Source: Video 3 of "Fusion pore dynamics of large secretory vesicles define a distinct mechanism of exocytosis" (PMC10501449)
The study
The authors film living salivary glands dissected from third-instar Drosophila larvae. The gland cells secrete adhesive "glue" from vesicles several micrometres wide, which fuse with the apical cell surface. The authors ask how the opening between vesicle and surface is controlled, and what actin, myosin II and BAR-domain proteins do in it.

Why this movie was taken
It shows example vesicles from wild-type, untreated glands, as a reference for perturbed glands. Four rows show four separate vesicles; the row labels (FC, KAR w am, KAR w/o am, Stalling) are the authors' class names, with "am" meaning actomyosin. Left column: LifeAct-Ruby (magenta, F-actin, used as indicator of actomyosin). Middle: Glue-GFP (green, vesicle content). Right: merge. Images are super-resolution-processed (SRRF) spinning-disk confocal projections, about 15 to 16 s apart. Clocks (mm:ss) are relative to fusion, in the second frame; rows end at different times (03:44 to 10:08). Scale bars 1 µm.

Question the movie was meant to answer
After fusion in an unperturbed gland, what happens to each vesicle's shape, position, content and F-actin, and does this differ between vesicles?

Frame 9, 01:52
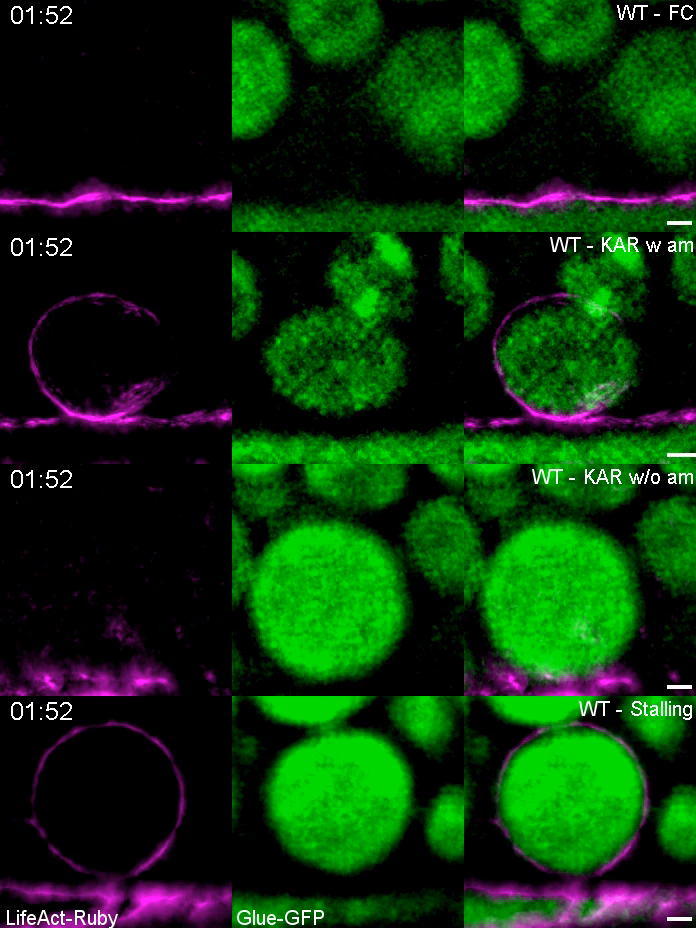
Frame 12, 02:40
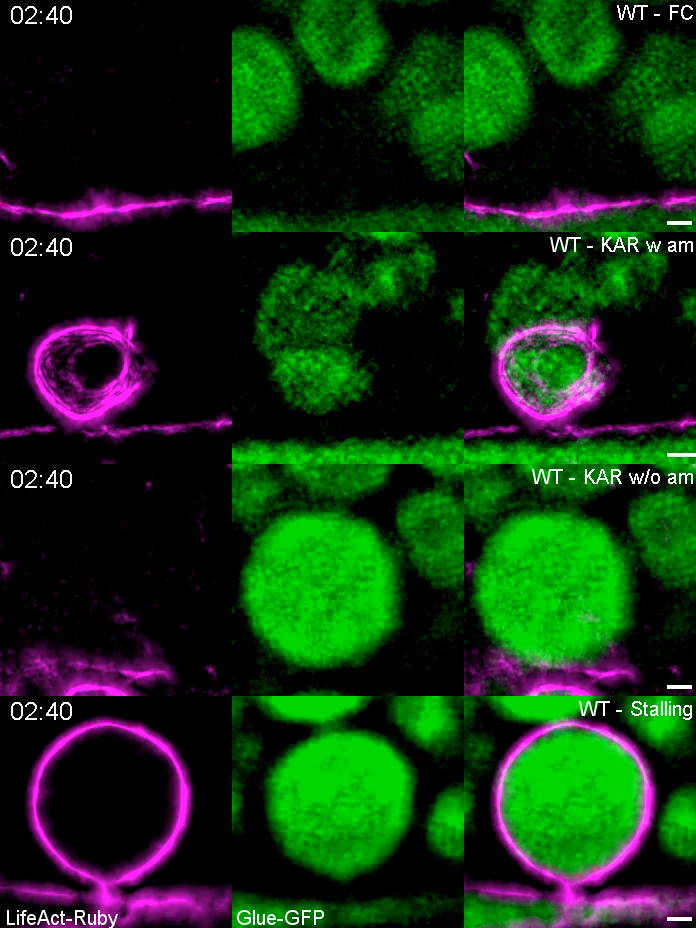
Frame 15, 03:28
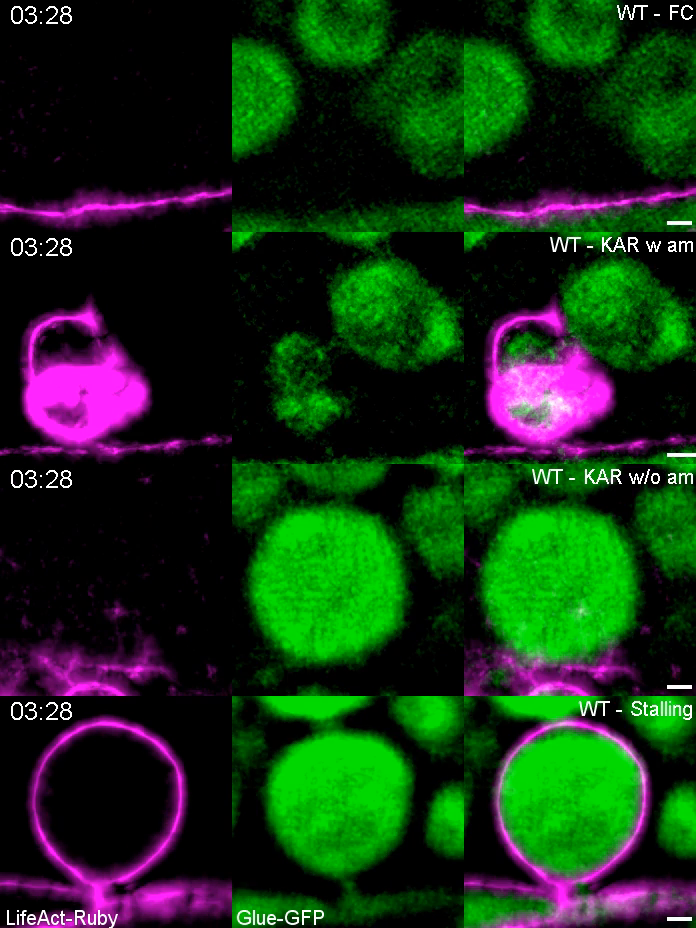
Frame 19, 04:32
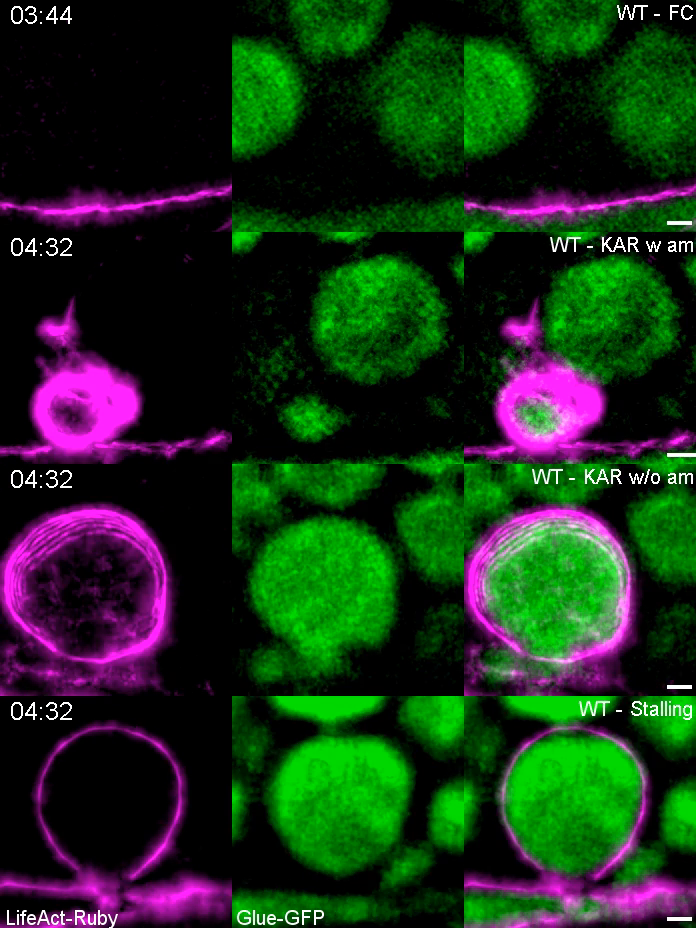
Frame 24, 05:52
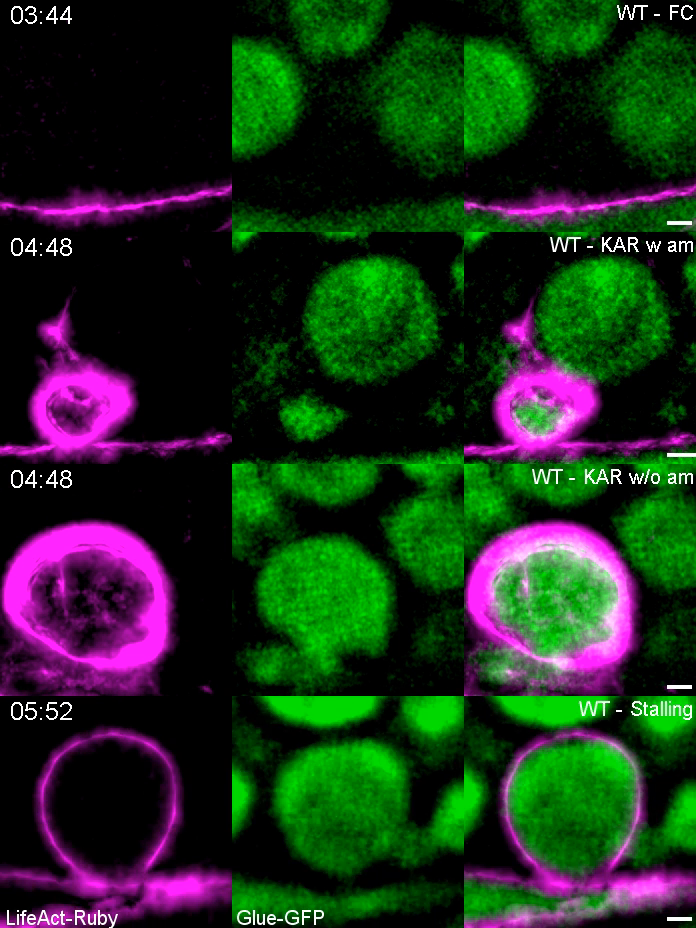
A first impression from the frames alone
The uncoated vesicle widens and dims again minutes after its recorded fusion, one frame before actin appears. Seen: the vesicle stays full and without a shell from 00:00 to 03:28. At 03:44 it widens by about 5% and its glue dims by about a tenth (values from the notes). F-actin speckles outline it at 04:00 and a dense shell follows by 04:32-04:48. Inference: a first pore that opened and closed, then a second fusion that started the coat, would explain this as kiss-and-run followed by productive exocytosis of the same vesicle. Renewed widening of a pore that never closed, or a small focus change, could also do it.

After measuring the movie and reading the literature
Glue vesicle swells twice before its actin coat
One fly salivary-gland glue vesicle, already swollen from a first fusion, swelled again nearly four minutes later and gained an actin coat one frame after that; the paper itself marks this moment as the vesicle's second fusion.

When a large glue vesicle in the fly salivary gland fuses with the apical surface, it usually swells, gains an actomyosin coat within about a minute, and is squeezed empty. Whether the first pore of the vesicle studied here ever closed cannot be tested: this row has no dye, membrane or pore marker, and my gap measurement was confounded.

What is seen, in one vesicle, is clear. It swells and brightens at 00:00 and then keeps its size, content and bare rim for over three minutes. Between 03:28 and 03:44 its outline grows 9.8% in area against plateau steps of at most 2.7%, and it widens in 8 of 8 directions at three fixed thresholds. Its glue dims 10.9% then and 14.6% by 04:00. Two neighbours also dip by 4.5-7% at 03:44 on one measure, though hardly on another, so part of the first drop may be shared; they recover by 04:00 and this vesicle does not. Rim actin rises about eightfold at 04:00 and is dense by 04:16-04:32, after which the vesicle shrinks.

The order repeats in one vesicle of Video 2 in the presence of CK666: second widening and dimming at 01:52, coat at 02:24, with the caveat of a collapsing neighbour. In Video 6, without a glue channel, my measurement finds no second step above noise, although Fig. 3D marks one at 02:30, and the myosin coat there comes some 2.5 minutes later. A coat within one frame is therefore not a rule. A single-fusion vesicle in Video 1 goes straight to its coat.

The best explanation is kiss-and-run followed by a second, productive fusion (about 70%). A narrow pore that never closed and later widened remains open (about 22%): the vesicle does not shrink between events or brighten again. Focus drift is unlikely because the step is abrupt, in all directions and sustained, though neighbouring sections do drift gradually.

It is already in the paper. Fig. S2A marks both fusions of this same vesicle, eight image rows mark consecutive fusions of this class, and the text and Video 2 legend state the sequence. The reviewers were told that most such events eventually go on to crumpling. A related two-step release is printed for fly neuronal vesicles in PMC10357034. Only the trace is added, so the score is low.

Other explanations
1) A narrow pore that never closed and widened at 03:44: about 22%, not excluded. For: stable size without shrinking, no second brightening, 16 s lag; narrow pores of about 0.5 um persist 10 min in 500 uM CK666. Against: no coat for over 3 min, while the row 4 vesicle coats by about 01:52; but row 4 shows brightening rather than clear swelling at 00:00, so it is a weak comparison.
2) Focus or axial drift: about 5%. For: neighbours' sections shrink in frames 12-16, so something drifts. Against: that drift is gradual, while this vesicle's step is abrupt, in all sectors, sustained, and followed by the coat. The authors' 3D check of swelling is on another vesicle.
3) Display rescaling or SRRF normalisation: about 2% for the widening; may explain part of the dimming at 03:44, not its persistence.
4) Fusion with an unseen vesicle: about 1-2%; no partner seen.

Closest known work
PMC10501449 (opened): same vesicle, same order, same interpretation; what is left is only a size and brightness trace of one vesicle. PMC10357034 (opened): fly neuronal dense-core vesicles, where full fusion 'could occur with a DCV that had already had a kiss-and-run event'; same two-step idea, shown by fluorogen entry, but sub-micron vesicles and no actin coat. PMC4686765 (opened with four search words, no match; abstract): pore formation and PIP2 redistribution precede actin on vesicles; I found nothing there on refusion. PMC10038153 (search abstract only): actin crosslinker on fly glue granules.

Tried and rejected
Low fixed-threshold connected areas merge with neighbours in frames 17-18, not used. Vesicle-to-apical gap as a test of detachment: confounded. Video 2 area after the second swelling: outlines leak into touching neighbours (+24%; connected area only +1.5% to +27% by threshold), so only the width and the image are used; width falls to 90 px one frame later, 33% of pixels were saturated beforehand, and a neighbour was collapsing beside it and could have freed space. Video 6: +4.9% at 02:15-02:30 equals the preceding -4.7% step, so no detection. My earlier statement that neighbours were simply steady is withdrawn in favour of the mixed result in a check.

